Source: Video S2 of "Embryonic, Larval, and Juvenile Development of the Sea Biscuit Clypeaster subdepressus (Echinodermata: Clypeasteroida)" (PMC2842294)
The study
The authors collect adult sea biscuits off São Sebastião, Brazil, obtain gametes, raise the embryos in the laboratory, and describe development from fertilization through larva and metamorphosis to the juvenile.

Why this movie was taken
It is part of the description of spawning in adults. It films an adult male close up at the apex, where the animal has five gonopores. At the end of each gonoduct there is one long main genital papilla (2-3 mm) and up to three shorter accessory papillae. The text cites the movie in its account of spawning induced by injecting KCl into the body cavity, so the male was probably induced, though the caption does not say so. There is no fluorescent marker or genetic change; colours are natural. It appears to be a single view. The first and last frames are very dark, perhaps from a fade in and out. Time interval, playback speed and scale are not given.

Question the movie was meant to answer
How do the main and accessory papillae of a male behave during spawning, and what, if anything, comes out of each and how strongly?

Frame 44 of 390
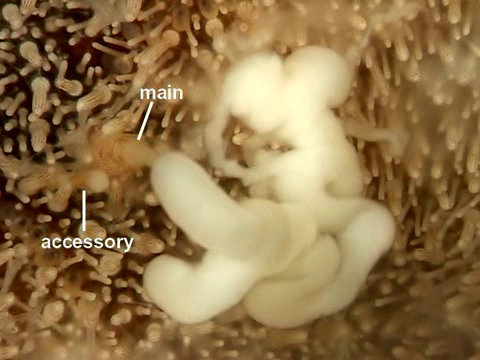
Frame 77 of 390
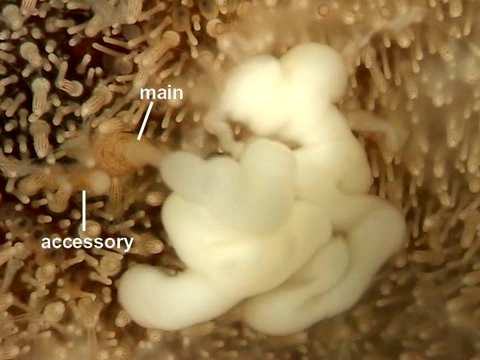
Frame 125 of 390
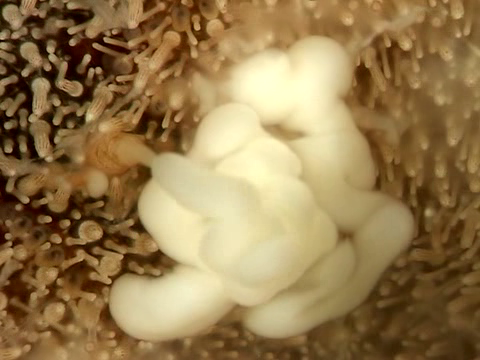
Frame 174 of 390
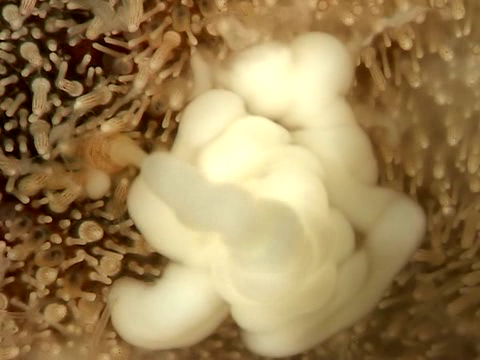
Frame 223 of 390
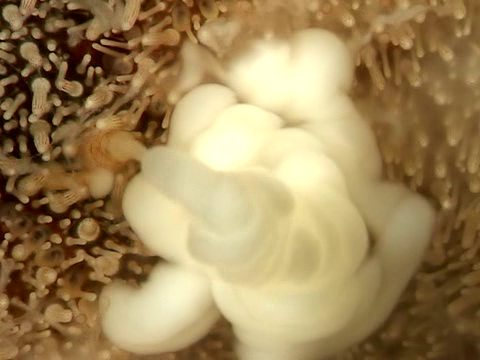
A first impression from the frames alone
The accessory papilla carries a slowly growing bead while the main papilla beside it streams. Frames: the bead widens by about a third, keeps a smooth outline and sags to an egg shape. It never forms a stream, while the main papilla feeds a thick column throughout. Inference: the bead is probably semen oozing through a narrow or partly closed branch of the same gonoduct, so one pressure source would give two very unequal outputs. Swelling of the tip tissue, or the tip turning toward the camera, remains possible.

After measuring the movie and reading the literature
Short genital papilla oozes sperm as bead
While the long genital papilla of one spawning male sea biscuit pours out a thick column of semen, a pale bead slowly enlarges on the short papilla beside it, which fits the weak sperm release the authors already describe.

What the movie cannot settle comes first. No one sampled the bead in these frames, no section shows the bore of either papilla, and the only other spawning movie, of a female, shows no accessory papilla I could identify. Everything below concerns one bead on one papilla of one male.

In that male a long genital papilla extrudes a thick white column, and beside its base a short orange papilla carries a smooth pale bead. The first reader saw the bead swell without becoming a stream, and the pixels agree. Its outline was steady until about frame 86, then enlarged to about frame 290, changing from a ball to an egg. How much depends on the measure. The edge contour gives 25% in diameter; a stricter mask of pale, non-orange pixels gives about 14%. All five measures rose, though one was too noisy to use for size. Painting out the label did not remove the growth, and the same contour on a spine bulb and a spine tip showed no trend. One of two tube-like appendages rose by 11% under a cruder measure, so small differences mean little. After frame 290 the outline includes stalk and the pale mask shrinks, so I claim nothing there. The papilla turns late in the movie, which must contribute to the egg shape.

Semen is the likeliest content, at about 85%. The bead is unribbed and less red than its stalk, and Figure 1A, apparently the same area at another moment, shows no evident bead. But it is duller than the main column and in late frames merges with the stalk like a widened tip, so swelling tissue remains possible.

The weight comes from the source paper. Its Results state that accessory papillae of males released small quantities of sperm under low intensity flux, citing Figure 1A and this movie, and the caption says both papillae are releasing sperm. The strong-versus-weak contrast is the authors' own result. The extra inference, that a narrow or partly closed branch makes one pressure yield two outputs, is untested: the text places the papillae at the end of each gonoduct, and I found no measurement of bore, muscle or pressure. I therefore call the interpretation partly supported.

What is left as new is the time course of a single bead. Searches found no other account of accessory papillae in echinoids, within open titles and abstracts. The observation is real and already in print, so interest is low.

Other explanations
1) Swelling or eversion of the papilla tip tissue (about 10%): fits the intermediate colour and the late blending into the stalk, and the paper mentions an earlier suggestion, from another study, that papillae swell in spawning; against it, Figure 1A shows no evident bulb and the authors report sperm. 2) Rotation or approach toward the camera as the main cause (about 4%): the bead moves several pixels, and the papilla clearly turns after frame 240, so this surely adds to the egg shape and may inflate the measured size; but area rose from frame 98 to 210 while the bead still looked like a ball. 3) Focus, zoom, label or exposure artefact (about 1%): fixed patches and contour controls do not follow it and label removal does not abolish it. One tube-like appendage did rise 11%, so small changes should not be read closely.

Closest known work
PMC2842294 (source, opened at the relevant passages and Figure 1): same movie, same finding of weak sperm release from accessory papillae; it lacks only the time course and shape of one bead, which is all that is left as new. PMC8034357 (opened at passages): sea urchins in the field releasing gametes in batches with clots near the gonopores; it does not compare papillae of one gonoduct in those passages. Five searches listed no other paper on accessory genital papillae in echinoids; they match titles and abstracts in open PubMed Central only.

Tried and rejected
Zoom, drift and focus as the cause. Brightness change. Label line pulling the contour: painted out, growth remained. Repeated frames: none among frames tested. The a* contour as a size measure: too noisy. Size after frame 290: the contour takes in stalk, so not used. Female movie as negative control: no accessory papilla identifiable. Corrected from my first version: wrong range for the tube-like appendages, one of which does rise 11%; an overstated count of stable patches; and a growth figure based on only one measure.

